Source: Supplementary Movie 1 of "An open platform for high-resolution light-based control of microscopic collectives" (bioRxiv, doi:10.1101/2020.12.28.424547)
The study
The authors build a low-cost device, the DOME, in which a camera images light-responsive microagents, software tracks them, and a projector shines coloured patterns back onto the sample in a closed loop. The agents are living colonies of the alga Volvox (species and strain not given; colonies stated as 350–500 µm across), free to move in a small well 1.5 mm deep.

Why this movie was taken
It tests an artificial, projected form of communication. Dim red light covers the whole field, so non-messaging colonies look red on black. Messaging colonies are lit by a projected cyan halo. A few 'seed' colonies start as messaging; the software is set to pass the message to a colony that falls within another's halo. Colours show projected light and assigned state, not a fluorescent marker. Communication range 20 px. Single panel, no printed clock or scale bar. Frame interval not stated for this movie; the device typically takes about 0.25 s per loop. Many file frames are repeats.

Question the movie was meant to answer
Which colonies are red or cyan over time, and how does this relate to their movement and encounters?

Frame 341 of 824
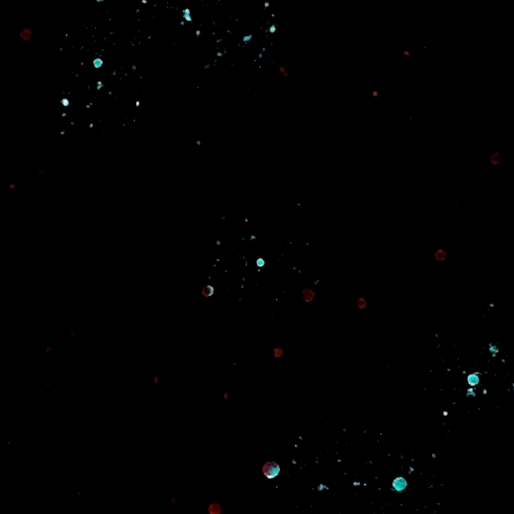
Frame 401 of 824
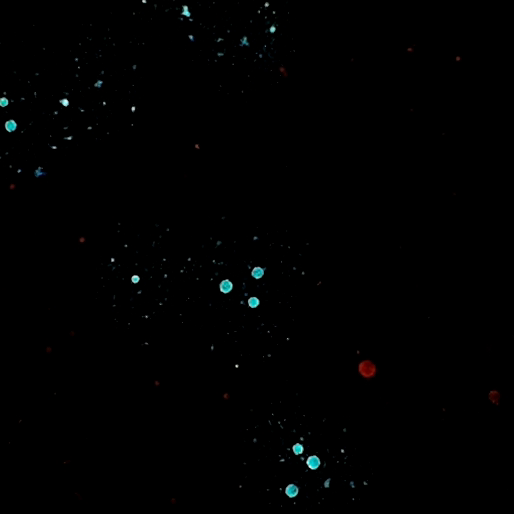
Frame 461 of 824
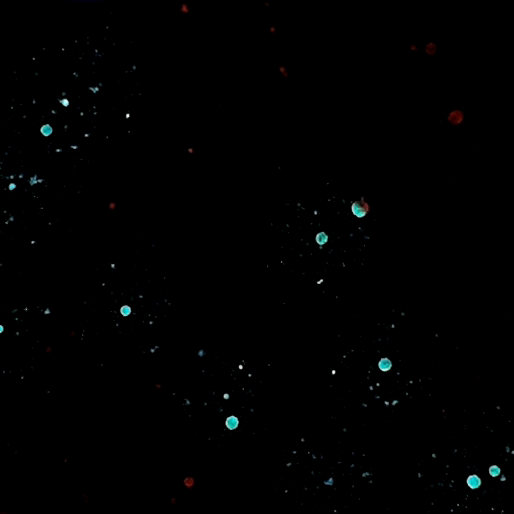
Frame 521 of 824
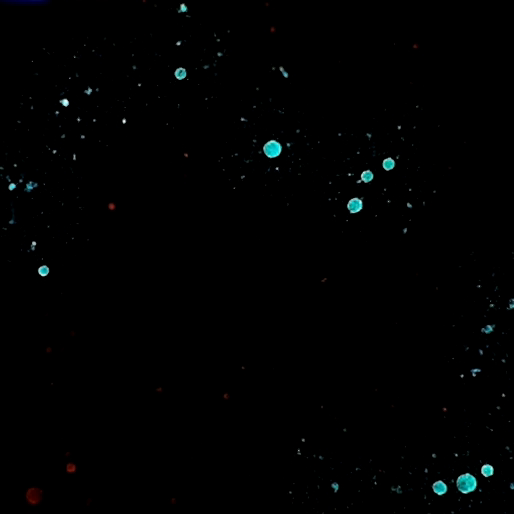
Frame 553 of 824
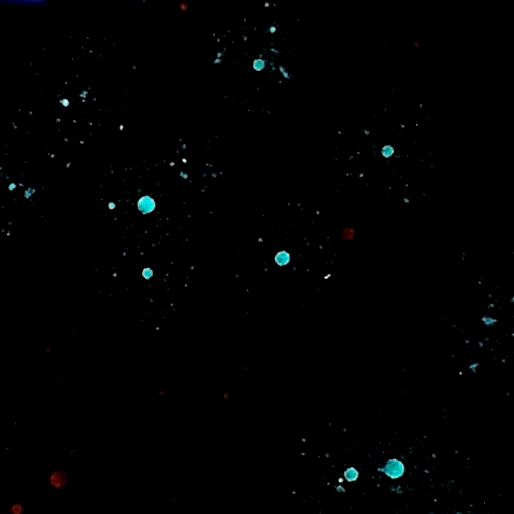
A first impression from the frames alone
Colonies brake sharply when newly lit, then regain their pace while the light stays on. Seen in frames: step length collapses as light reaches a colony and returns while it stays fully lit. The first lower-group recruit goes from about 2.5 px per file frame to about 0.5 (749-762), passes through about 1, and reaches about 3 by 789-817. My earlier analysis found slowing in all 18 clean dim-to-lit transitions, but not typically in already-lit colonies coming within range of another (16 cases) or in dim colonies approaching one another (17). This makes crowding an unlikely cause. Established: V. rousseletii transiently slows on a light step and then adapts (PMC2920248). Inference: the same adapting flagellar response acts here. The projected message is therefore also a physiological stimulus, which the background's communication scheme does not include.

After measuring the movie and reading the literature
Swimming algae brake when the message lights them
When a projected "message" light first hit a swimming Volvox colony, it usually slowed to about a third of its speed (28 of 31 arrivals slowed clearly) and most sped up again over several seconds while still lit, a known Volvox light response that the source paper already reports in companion experiments.

Volvox colonies swim freely here while software lights those that hold an artificial "message". The first reader saw colonies brake when the light reaches them and speed up again while it stays on. That is real, though not universal. Of 31 motile transitions from dim red to cyan, 28 fell below three quarters of their previous speed, with a median of 0.36. Random moments in steadily red or lit colonies gave 0.99 and 1.05. Of 18 that stayed lit long enough, 13 regained three quarters of their pace. Matching Fig. 2b to the movie puts half-recovery near 4 s (inferred).

What could not be tested comes first: there is no matched red step, light intensity, depth information or view of flagella. Sinking or turning out of plane may contribute, and the flagellar cause is inferred.

Encounters are not the main cause. None of 9 red-red and 3 of 21 lit-lit approaches slowed that much, against 28 of 31 newly lit. Half-lit outlines mislead tracking for a frame or two, not for about eight. The brake repeats in two of three other movies. In Movie 2, green alone slowed 12 of 16, but late speed exceeded the dip in only 10 of 15. In Movie 4, pulsed colonies fell to 0.65 and unpulsed ones stayed at 0.90-0.96. Movie 3 defeated my tracker.

The best explanation is the ordinary adaptive photoresponse. In V. rousseletii, light cuts speed to 35-45% and recovery takes 3-4 s (PMC2920248). Depth agrees; recovery here is slower, for unknown reasons.

The source paper already reports the behaviour: colonies slowed on entering a light trail "for a short period of time, before resuming their motion", and cyan pulses are then used to slow them (Fig. 2g,h). In what I read, it does not say that the same brake acts in the communication assay, so that receiving a message changes the movement on which spreading depends. That is a useful caution about Fig. 2b, but a corollary.

A weaker pattern concerns light loss. All nine colonies with a baseline then swam above its median (1.43 times; still-lit colonies 0.77). But only six beat their own fastest earlier pace, three were accelerating before dimming, one was already fast, only three of seven later returned to baseline, and Movie 4's short pulses show no overshoot. A rebound and a tracker that loses fast swimmers remain open; a timed switch-off would decide.

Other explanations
(1) Crowding: 0/9 red-red and 3/21 lit-lit approaches fell below 0.75, against 28/31 newly lit; Movie 4 needs no encounter. About 2% as main cause. Limit: the 9 red-red cases come from only 6 colonies.
(2) Half-lit centroid error: can distort 1-2 kept frames; the median slowing lasts about 8, mostly fully lit. About 2% as main cause.
(3) Turning or sinking out of plane: untested and not excluded. PMC2920248 reports sinking about 0.45 mm with the slowing in a vertical chamber, and this well is 1.5 mm deep. About 20% as a substantial part; it would still be a response to light.
(4) Slow colonies are recruited more easily: does not give a timed drop from each colony's own pace, nor Movie 4's random targeting. About 2%, though some colonies were slow before detected light (tracks 14, 15).
(5) Brightness in general rather than blue-green: untested, no matched red step.

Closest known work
NEAREST: the source preprint (opened). Same device, organism and slow-then-resume response to cyan; only the protocol differs. Left as new: a measured brake and recovery in the messaging movie itself, a corollary.
PMC2920248 (opened, passages): V. rousseletii, speed to 35-45% within 1 s of light-on, recovery in 3-4 s, transient reversal of anterior flagella. Differs: uniform light, known species, faster recovery. After periodic pulses ended, bead tracks stayed at the maximal level; no overshoot mentioned in the passages read.
PMC7616094 (opened, passages): reviews the adaptive response of V. carteri; its model gives an opposite-sign step-down response for Chlamydomonas turning.
PMC7616084 (opened, passages): Gonium drop-and-recovery in beat frequency.
PMC11009755 (opened, searched for Volvox): later DOME; mentions Volvox only as the earlier agent.
PMC2895096: requested, not in the open collection.

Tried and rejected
Crowding, half-lit centroid error and slow-colony recruitment as main causes. Colony size as a predictor of brake depth: no relation (p=0.40). Second light steps in Movie 2: green to cyan 0.70 (9 cases, 56% below 0.75), blue to cyan 1.38 (2), cyan to blue 1.01 (1); too few to build on. Movie 3: no clean transitions. First lower-group recruit: wrong start coordinates, not followed. Two searches, one for a Volvox light-off speed-up and one for this side effect in light messaging, found no direct report. My earlier statement that speed falls back to baseline after light loss in most tracks was wrong (3/7) and is withdrawn.

